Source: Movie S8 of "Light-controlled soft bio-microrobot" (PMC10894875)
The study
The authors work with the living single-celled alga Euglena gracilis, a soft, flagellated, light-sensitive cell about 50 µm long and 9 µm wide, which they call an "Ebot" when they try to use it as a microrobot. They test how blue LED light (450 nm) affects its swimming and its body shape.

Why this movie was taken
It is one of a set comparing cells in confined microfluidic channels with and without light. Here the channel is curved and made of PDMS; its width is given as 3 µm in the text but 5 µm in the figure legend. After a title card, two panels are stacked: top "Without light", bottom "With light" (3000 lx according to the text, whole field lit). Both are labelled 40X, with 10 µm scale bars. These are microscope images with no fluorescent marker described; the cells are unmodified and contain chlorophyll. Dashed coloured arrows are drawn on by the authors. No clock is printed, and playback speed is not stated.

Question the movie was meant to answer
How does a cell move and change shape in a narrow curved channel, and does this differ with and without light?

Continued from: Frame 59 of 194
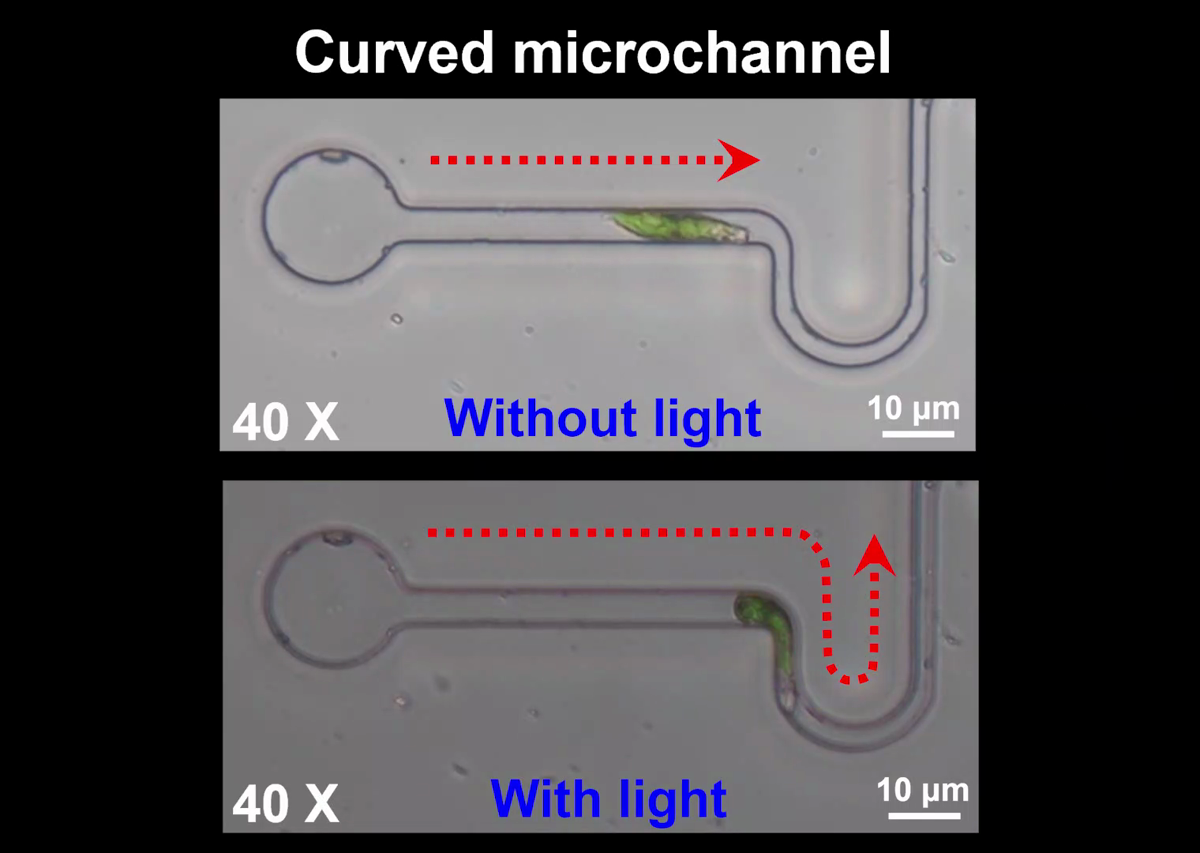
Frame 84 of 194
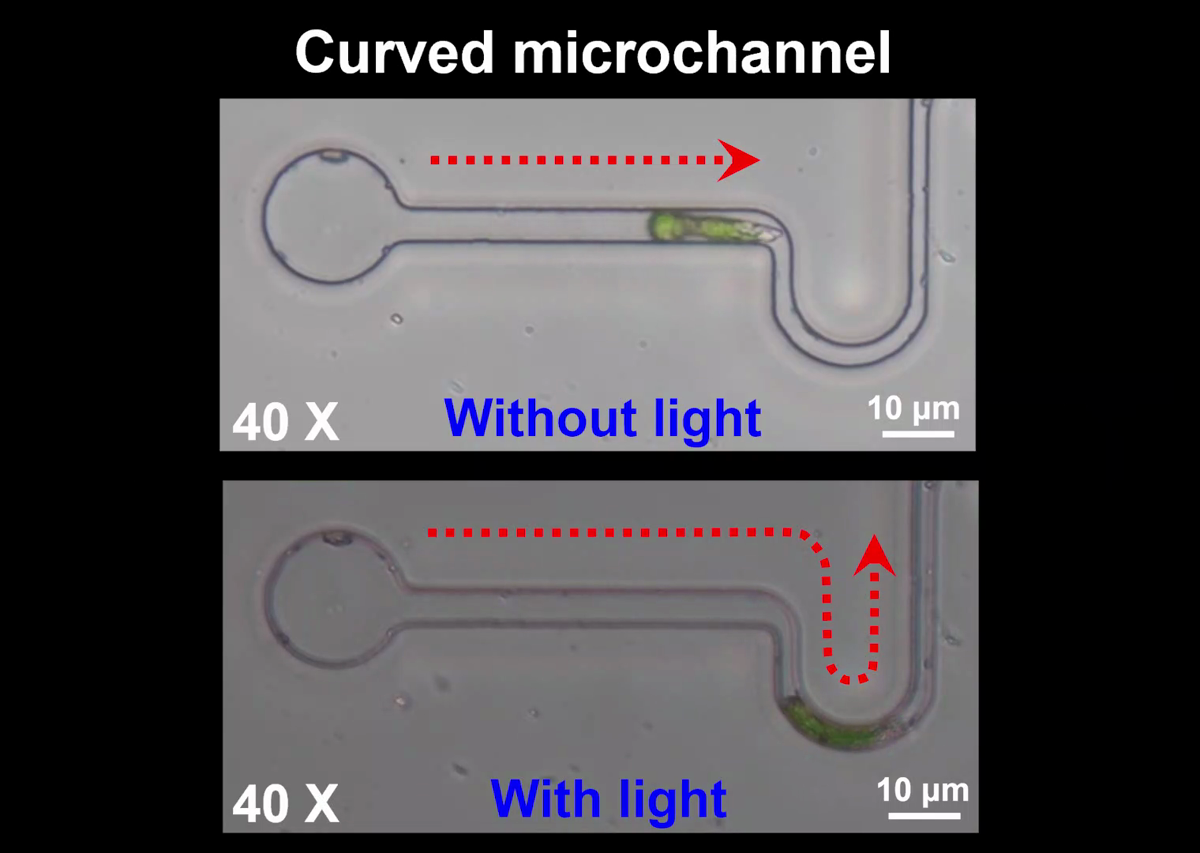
The cell in the light panel, now with the blue light off, pulls free of the corner and glides into the U-bend. Its rear and clear tip each advance about 18 µm, and the body keeps a length of about 20 µm while curving to fit the channel. The pliable pellicle lets the walls shape the cell. With no travelling bulge visible, flagellar pulling is a likely drive, though small surface shears against such close walls could be hidden. The earlier rearward movement therefore did not become a retreat. cAMP made under light falls to dark levels within about a second elsewhere (PMC13024336), so unless playback is greatly slowed it is an unlikely motor for this long run; release from the corner fits better.

The unlit cell instead runs through two metaboly cycles at the corner. It rounds from about 20 µm to a 10-11 µm plug, extends a slender clear tip to the far wall, then withdraws it and rounds again, its plug now about 3 µm farther back. It next pushes its rear toward the chamber and swings forward, ending stretched into the corner with a round bulge left at its rear. Pellicle sliding probably drives these changes, but the slip shows weak grip, and compared with the start of this interval each end has gained only about 5 µm.

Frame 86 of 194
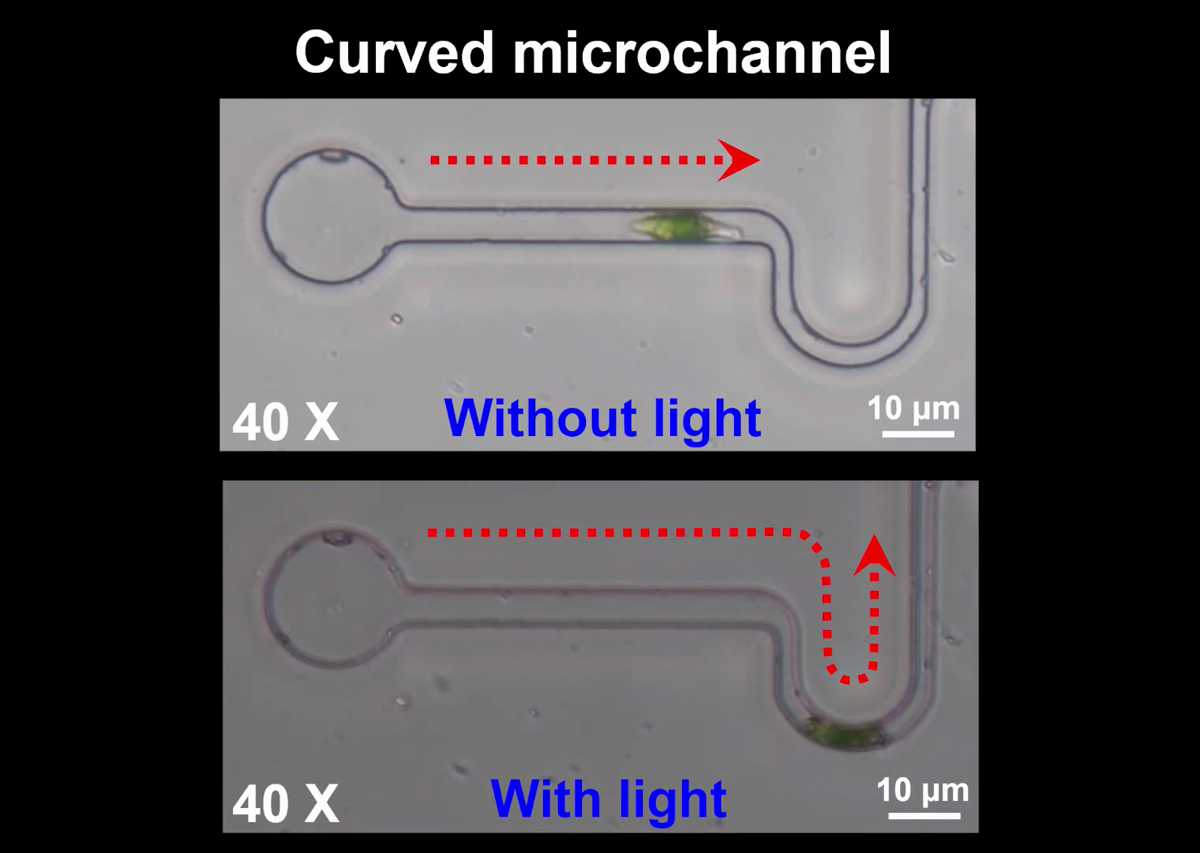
Both cells shorten, probably by pellicle sliding, and the cell in the light panel does so around another brief blue exposure. The contraction is already under way while the light is on: the body has shortened from about 20 to 15 µm, with its rear forward and its clear tip back by nearly 3 µm each. When the light goes off the cell is about 12 µm long, its rear some 4 µm farther on, its tip some 4 µm back, and its chloroplasts packed into a compact plug. This is the second time the front has been drawn in as blue light came on, and strong light is known to provoke such shape changes in Euglena, so a light response is a fair candidate, but the mechanism is a guess.

The unlit cell warns against certainty, since it contracts to about 16 µm without light. Its tip first leaves the corner, then the whole cell slips back about 2 µm. Its bulge moves only about 1-2 µm in the channel while shifting from rear to mid-body, with a tapered tail emerging behind. A wall-gripping bulge passing forward through the body would drive the cell backward, so this could be reversed crawling rather than only the weak grip I inferred earlier.

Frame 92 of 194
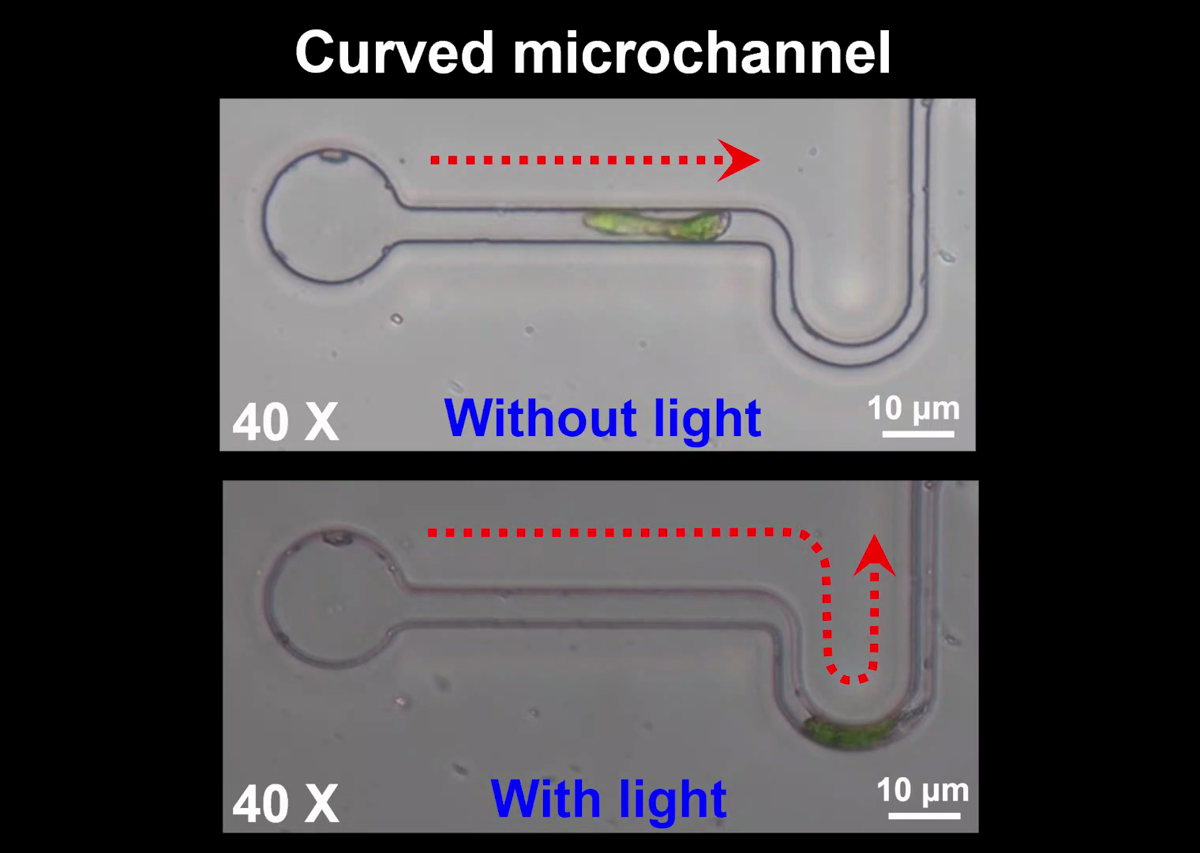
The unlit cell turns its contraction into a backward extension, which strengthens the case for reversed crawling. Its bulge shifts from mid-body into the front, absorbing the clear tip into a blunt end, while the chloroplast-bearing tail pushes about 7 µm toward the chamber. The front first withdraws about 2 µm, then regains roughly a third of it, so the cell lengthens to about 21 µm. Pellicle sliding probably passes the swelling forward and squeezes cytoplasm into the tail. The plump front, touching the walls, could serve as the anchor the tail pushes against, although a pull from an unseen flagellum cannot be excluded.

The cell in the light panel, with the blue light off, reverses its rounding. Its rear edges forward about 1.5 µm in the U-bend and slips back again, while a clear tip re-extends by roughly 6-7 µm, restoring the length to about 19 µm. The contraction was therefore brief and reversible. Recovery in darkness fits a light response, but so does an ordinary metaboly cycle. Since the rear ends about 4 µm ahead of where it stood before the contraction, and the tip 2-3 µm ahead, the whole cycle amounts to a small forward step.

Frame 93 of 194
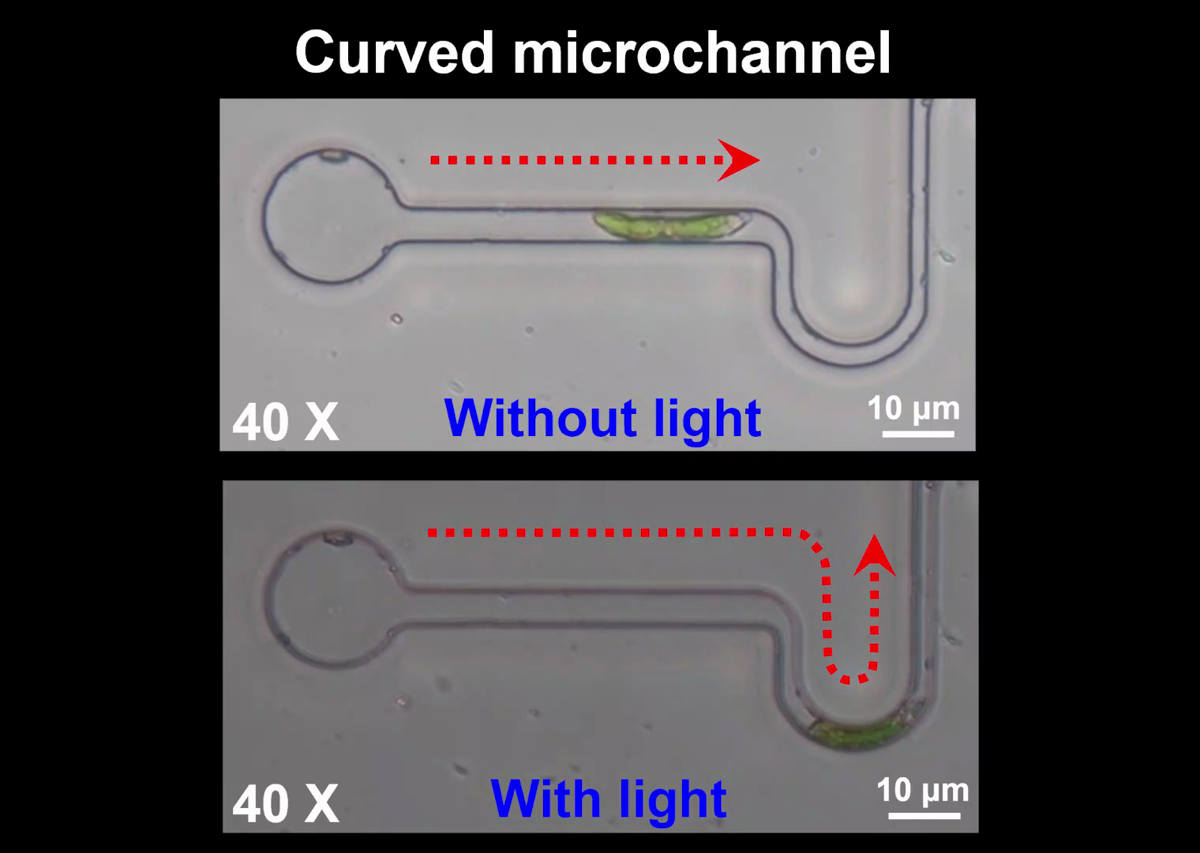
The unlit cell reverses direction, so its backward extension did not develop into a sustained backward crawl. Its blunt front bulge disappears, the thin waist refills and the clear tip re-emerges toward the corner. Pellicle strips have probably slid to spread the gathered cytoplasm and chloroplasts more evenly along the body. The tip gains about 3 µm while the tail also comes forward by 1–1.5 µm, so the cell lengthens to roughly 22 µm and its centre moves ahead. Elongation alone would push the tail backward, so something else must pull or brace the cell. It arches with its middle against one wall and its ends near the other, which may provide grip, but an unseen flagellum could also pull it.

The cell in the light panel, with the blue light still off, shifts its rear and chloroplast mass about 1 µm farther around the U-bend, while its tip barely moves. This fits drawing the rear up behind the extended tip, but the shift is too small to establish a crawling step or an effect of light.

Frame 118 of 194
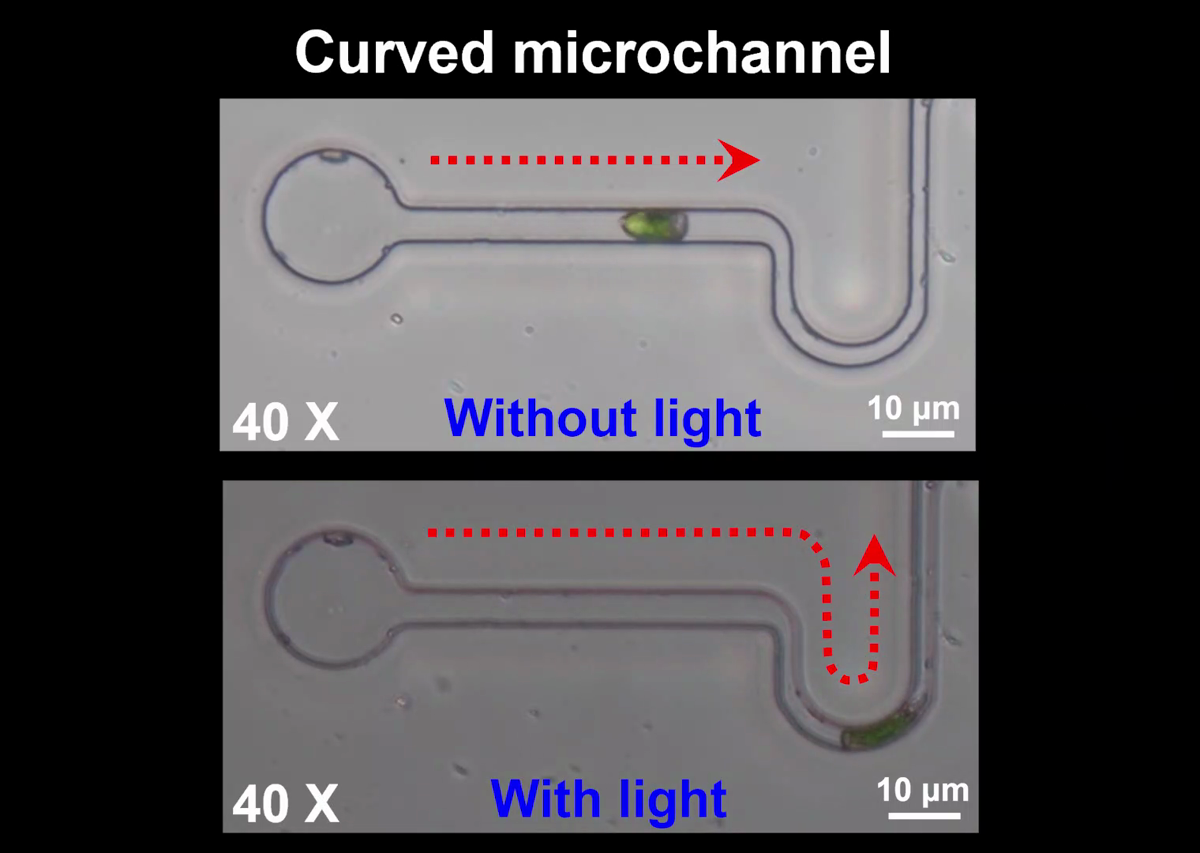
The unlit cell makes a clear forward crawl-like step, loses it, and ends with almost no net travel. It shortens to about 17 µm, then pushes its rear toward the chamber until it is about 24 µm long, with a wall-touching swelling toward the front. The body next slides forward past that swelling: the rear gains about 14 µm and the clear tip about 8 µm, while the swelling stays within a few µm of the same place and finishes at the rear. The reverse follows at once, the swelling returning to the front as the cell slides back. Pellicle sliding probably moves this swelling, which may act as the grip, although a flagellum could assist. The cell then rounds into a 10-11 µm plug, pushes out a thin clear tip as its rear slides back about 4-5 µm, and rounds again, its centre 2-3 µm behind where it began.

The cell in the light panel first moves about 4-5 µm farther around the U-bend, then rounds to about 10 µm, re-extends and shortens again, with no blue light visible. Its rear reaches about 7 µm ahead before slipping back about 2 µm, while its tip shows little net advance. Rounding without concurrent light weakens my earlier candidate light response. Leftover cAMP is an unlikely excuse, since elsewhere it falls to dark levels within about a second (PMC13024336), unless playback is greatly slowed.

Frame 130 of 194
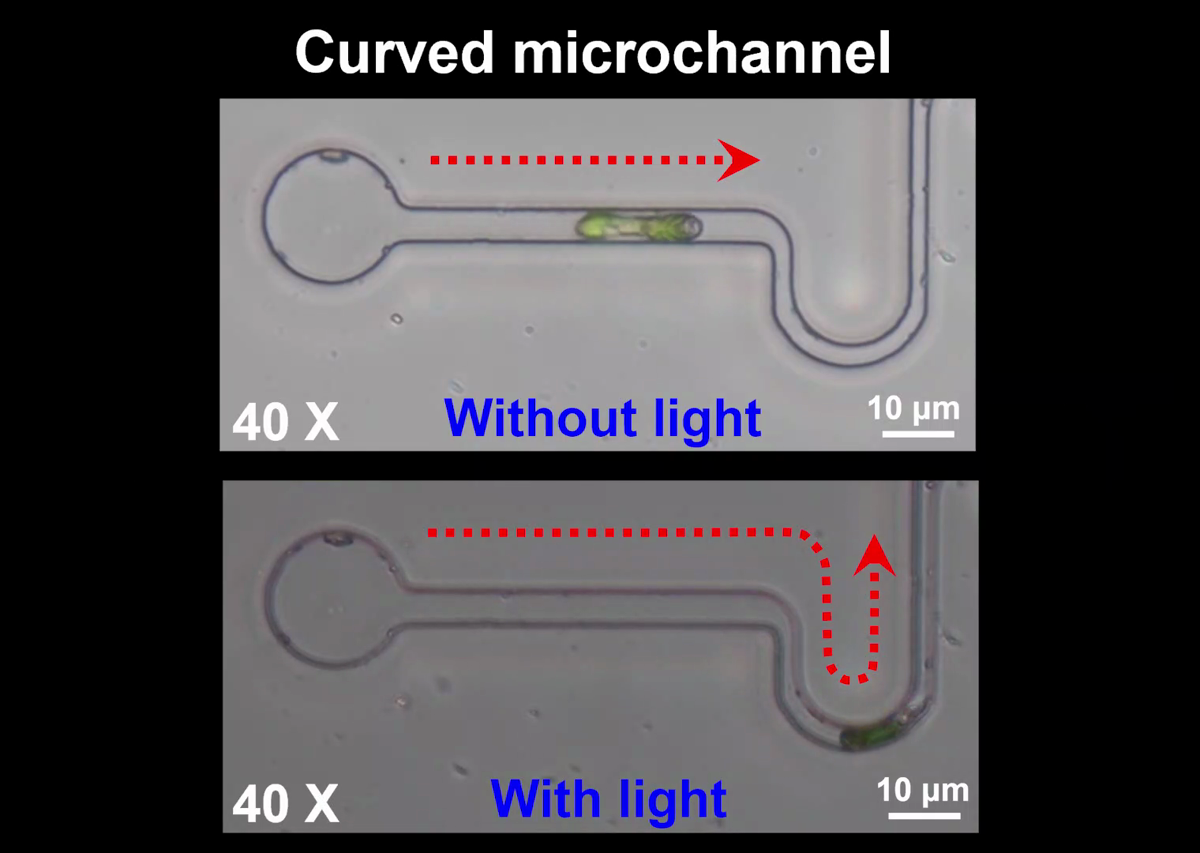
The unlit cell gives its clearest example yet of reversed crawling. It first lengthens from a 10 µm plug to about 18 µm, then draws its cytoplasm into a bulge near the rear with a thin clear tip ahead. That bulge passes through mid-body into the front, while staying within about 2-3 µm of the same place in the channel, and the cell centre moves back 6-7 µm around it. Pellicle sliding probably drives the wave, with the swelling as a moving grip on the walls; so weak grip alone, my earlier explanation, does not account for all of the slippage. The cell then regains about 2.5 µm and becomes dumbbell-shaped, its chloroplasts gathered toward both ends around a paler waist, so its net loss is only about 2 µm.

The cell in the light panel, with no blue light visible, brings its rear about 3 µm around the U-bend while drawing its clear tip in, until it is a plug only about 9-10 µm long. Its rear then slips back as the tip re-extends, leaving it about 14 µm long and no farther on. This rounding, as tight as the one around the earlier flash, happens without light, so the cell's own metaboly cycle is enough to produce it.

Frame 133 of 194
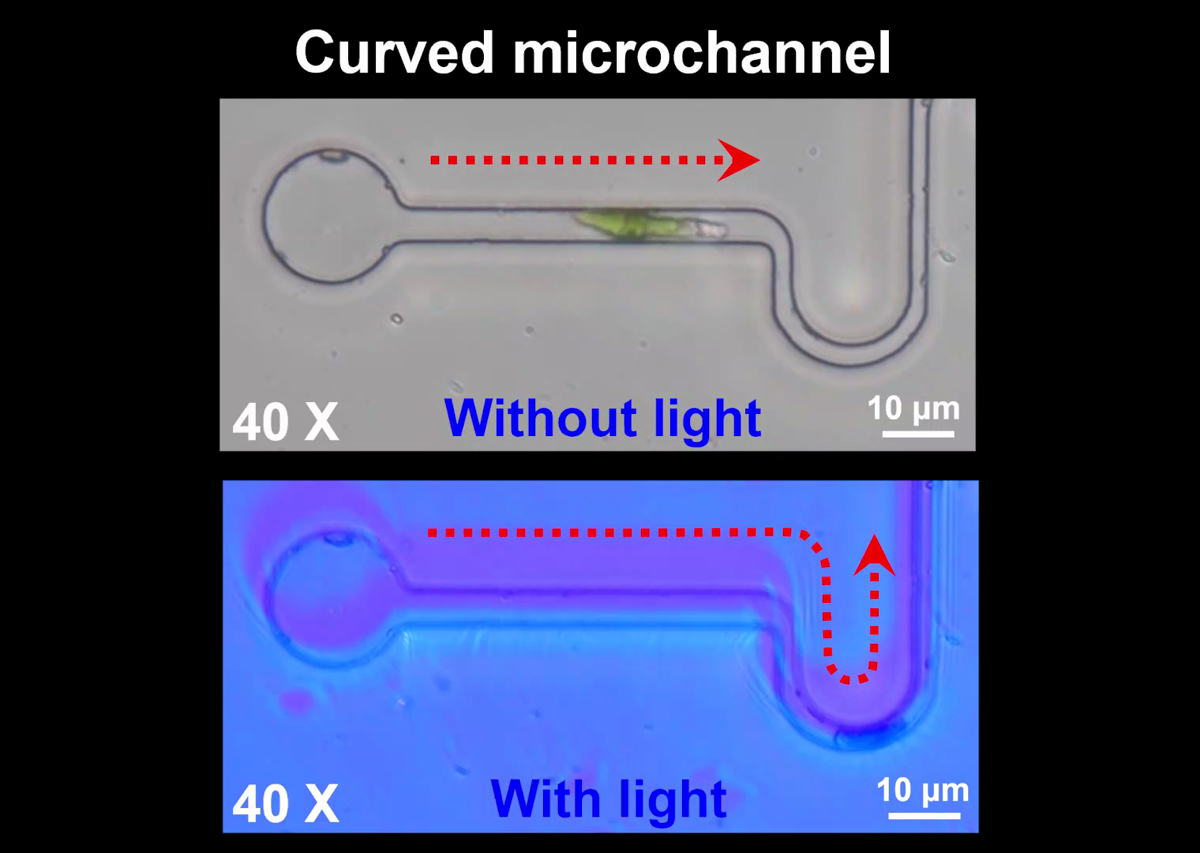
The cell in the light panel contracts again around a blue flash. Before it, a clear tip leads the chloroplast mass around the U-bend and the cell is about 14 µm long. During the flash the tip has already drawn back about 3 µm, and when the light briefly goes off the cell is a compact plug about 10 µm long, its rear almost unmoved. Pellicle sliding probably drew the front in. This is the third time the front has withdrawn as blue light came on, after the corner and the earlier flash in the U-bend, which revives the light response I had weakened, possibly through photoactivated cyclase. But the very first flash drew no withdrawal, and this cell also contracts without light. The light is now back on, the cell is still rounded, and there is no forward travel.

The unlit cell first moves forward almost 2 µm as a whole, then extends its clear tip while its rear slides back. It ends about 22 µm long, its dumbbell shape replaced by a bulge toward the rear, a tapered tail and a slim front. Pellicle sliding probably redistributed the cytoplasm. The tip gains about 3.5 µm overall but the rear gains nothing, so this is mainly elongation, with the bulge now placed as it was before the last backward step.

